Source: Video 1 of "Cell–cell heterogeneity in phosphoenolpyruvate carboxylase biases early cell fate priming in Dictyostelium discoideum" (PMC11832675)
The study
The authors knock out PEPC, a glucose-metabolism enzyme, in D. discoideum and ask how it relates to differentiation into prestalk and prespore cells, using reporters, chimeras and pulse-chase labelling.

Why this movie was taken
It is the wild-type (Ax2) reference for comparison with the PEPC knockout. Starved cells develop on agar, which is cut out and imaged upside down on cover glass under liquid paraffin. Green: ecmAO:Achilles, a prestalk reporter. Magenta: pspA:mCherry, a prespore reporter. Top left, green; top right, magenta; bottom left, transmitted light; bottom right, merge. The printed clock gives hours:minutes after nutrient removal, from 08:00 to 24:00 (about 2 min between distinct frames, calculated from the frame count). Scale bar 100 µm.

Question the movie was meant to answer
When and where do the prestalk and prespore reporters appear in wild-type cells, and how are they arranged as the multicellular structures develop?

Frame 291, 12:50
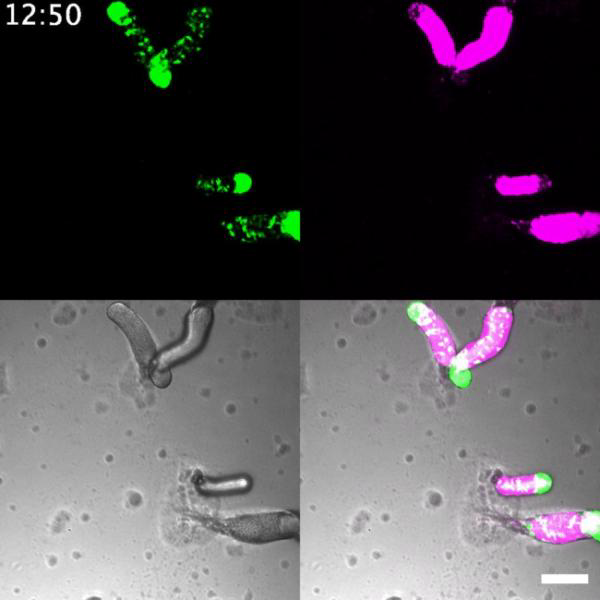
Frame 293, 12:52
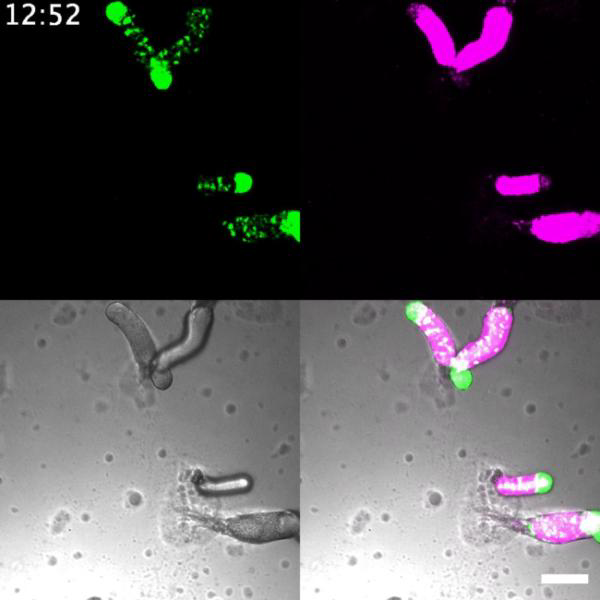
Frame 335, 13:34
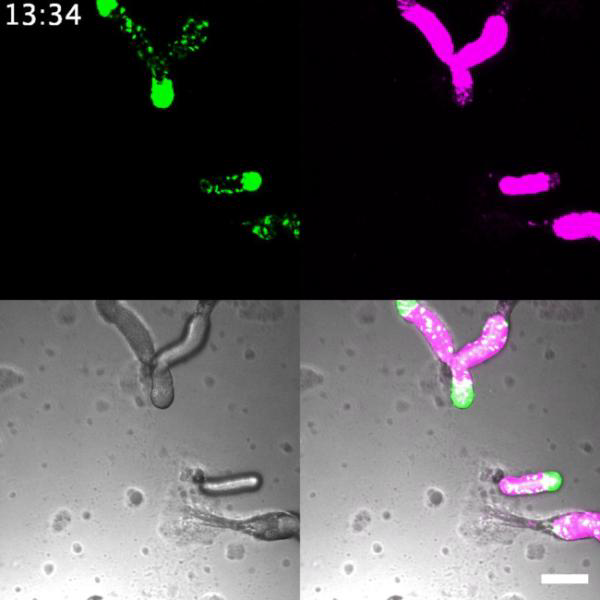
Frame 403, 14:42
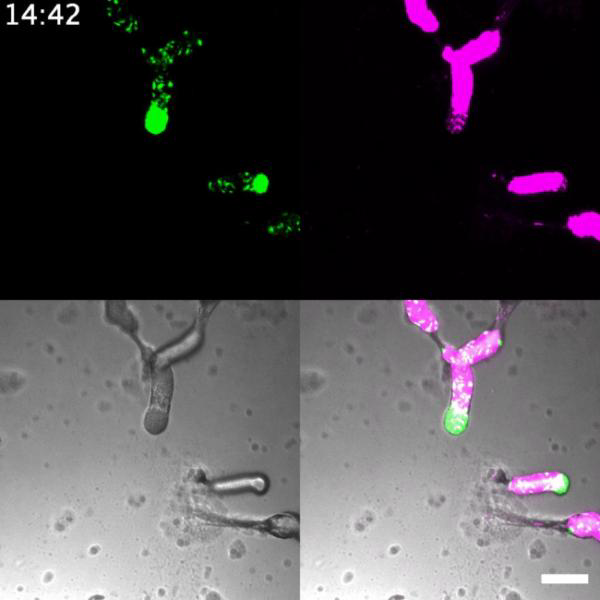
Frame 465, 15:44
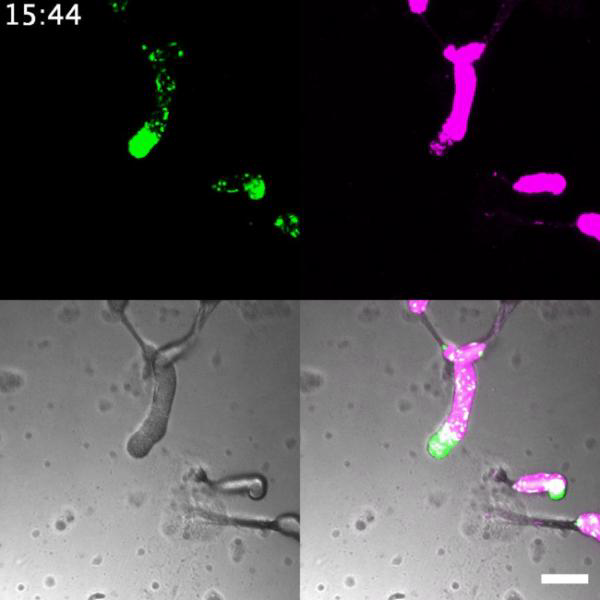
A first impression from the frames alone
A prestalk tip that began almost free of pspA fills with prespore reporter while staying strongly ecmAO-positive. Seen: at 12:50 the cap is nearly dark in pspA:mCherry. Specks appear at its base from about 13:00, reach through the cap by 14:42, thicken during the 17:16-18:24 contraction, and are near display saturation at 19:38 in a knob that projects clear of the body. The signal is still strong at 24:00. Tilt alone cannot explain a projecting knob, and early tips were equally bright in ecmAO but dark in pspA, so bleed-through is unlikely. Known: slug cells can change type, and mCherry is long-lived. Inference: prespore cells may invade a stalled tip, prespore cells may convert to prestalk while keeping old mCherry, or prestalk cells may carry mCherry in lysosomes from autophagy or from engulfed neighbours. If this is normal in confined wild-type slugs, late tip pspA in the PEPC knockout could not by itself be read as mis-specification.

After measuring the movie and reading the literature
One slime mould tip slowly gains spore marker
In one wild-type slime mould slug filmed under oil, the tip started low in the future-spore marker and gained it over about seven hours while staying bright for the future-stalk marker, but the images are too saturated to tell whether cells moved in, changed type or built up weak expression.

No single cell can be followed, both colours are clipped and there are no optical sections, so the cause of what follows is untested.

A Dictyostelium slug normally carries prestalk cells in its tip and prespore cells behind. The first reader saw one wild-type tip, low in the prespore reporter when it crossed another slug, later fill with it while staying bright for the prestalk reporter. That is there. Median pspA in the far part of the tip climbs from 23 at 11:00 and 45 at 13:00 to 124 at 15:00, 209 at 17:00 and about 242 from 20:00 on a 255 scale, with constant background. Signal is brightest near the tip's base first and then spread through it. A bright knob beyond a thin neck or dimmer collar argues against simple overlap with the body.

It is sustained in only 1 of 4 tips. Two others rise slowly at first, but one then leaves or tilts, and the other's apparent filling at 15:00 (230) falls back to 131 when the tip re-emerges, which shows that overlap can mimic filling. The fourth has no trend. Even in the focal tip the dimmest tenth falls again after 20:00. In the knockout movie one tip rises slightly, 22 to 31, near background, so that movie neither repeats nor excludes the effect. The chimera movie cannot test it.

'Near saturation' is only what the body showed at about 10:20; glow outside the tissue suggests the tip stays below the body at 23:00. The first reader's bleed-through argument fails because green is clipped throughout. A barely clipped green tip with magenta of 12 and flat green glow make bleed-through unlikely, although green-bright pixels in mounds are slightly higher in magenta.

I infer, at about even odds, pspA-positive cells mixing into the tip plus slow accumulation of stable mCherry. Change of fate, engulfed protein and cells picked up at the crossing are not excluded.

Figure 5A of the paper prints this field at 13:00 and 16:00, where faint and then speckled tip pspA is visible without comment. Its counts give about 1-2% double-positive cells at 16 h. Scattered pspA-positive cells in wild-type prestalk regions are already published, and prolonged migration is reported to blur prestalk fate. What is left as new is one live, saturated time course: a mild caution about reading late reporter signal in tips, with little bearing on the paper's conclusion, which rests on early slugs and dissociated-cell counts.

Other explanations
1. Body over or under the cap (tilt, overlap, projection), 20% as main cause. For: clear at 12:00-12:40 in the focal cap; the small slug's 230 at 15:00 dropped to 131 when its cap re-emerged at 18:40, so overlap can mimic filling in this movie. Against in the focal slug: bright knob beyond a neck or dim collar at 19:38 and 22:30-23:30.
2. Achilles bleed-through, 8%. For: green is clipped, so its true rise is hidden; in early mounds green-bright pixels are slightly higher in magenta (143 v 122 at 9:30; 179 v 155 at 9:50; r up to 0.23); the pepc- cap also rises slightly. Against: magenta 12 in a cap with green 236 and 11% clipped at 10:00; green glow flat at 7.4-9.0 from 13 to 23 h, though this proxy is weak.
3. Change of fate, either prespore to prestalk with old mCherry or tip cells switching on pspA, 15%. For: both signals in one cap; prestalk-to-spore conversion is reported to increase in prolonged migration (PMC2829058). Against: double labelling of single cells unresolved; 16 h counts only about 1-2% double-positive.
4. Lysosomal or engulfed mCherry, 4%. Prestalk cells are rich in autolysosomes (PMC6598861); vesicles cannot be resolved here, so untested.
5. Cells picked up from the crossed slug, 3%. First specks follow the crossing, and the only cap with sustained filling is the one that crossed. Early slow rises in 2 uncrossed caps speak against it as a requirement.

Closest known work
Nearest: PMC3253789 (opened). Control pspA:lacZ wild-type standing slugs have strong prespore staining plus scattered stained cells in the prestalk region. Same: pspA-positive cells in wild-type tips. Left as new: a live time course in one oil-covered slug of the tip's pspA signal rising over about 7 h, with an ecmAO label, and a bright knob ahead of a dimmer collar.
PMC2829058 (opened): says, citing earlier work, that prolonged migration increases prestalk-to-spore conversion; cotB:lacZ not in the prestalk region of AX4 or chtC mutants (this goes against a general presence of prespore markers in tips). Differs: no live tip filling.
PMC6598861 (opened): autolysosomes more numerous in prestalk cells; only bears on rival 4.
PMC8606421 (opened by keyword) and PMC2726288 (opened by keyword): no matching result in the passages searched.

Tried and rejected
Global gain change: rejected (background constant). Early-versus-late green brightness as a bleed test: rejected, both clipped. Treating all caps as rising: rejected on re-check, since the left cap shows no trend and the small cap's first rise was reversed. Treating pepc- as showing no rise: rejected on re-check, since one slug rises 22 to 31. Speck tracking: not possible at 2 min. True cap/body ratio: not recoverable; glow proxy has limited sensitivity (body control 12.8 to 22.5). Ten literature searches returned mostly the same papers, so absence is weak evidence.

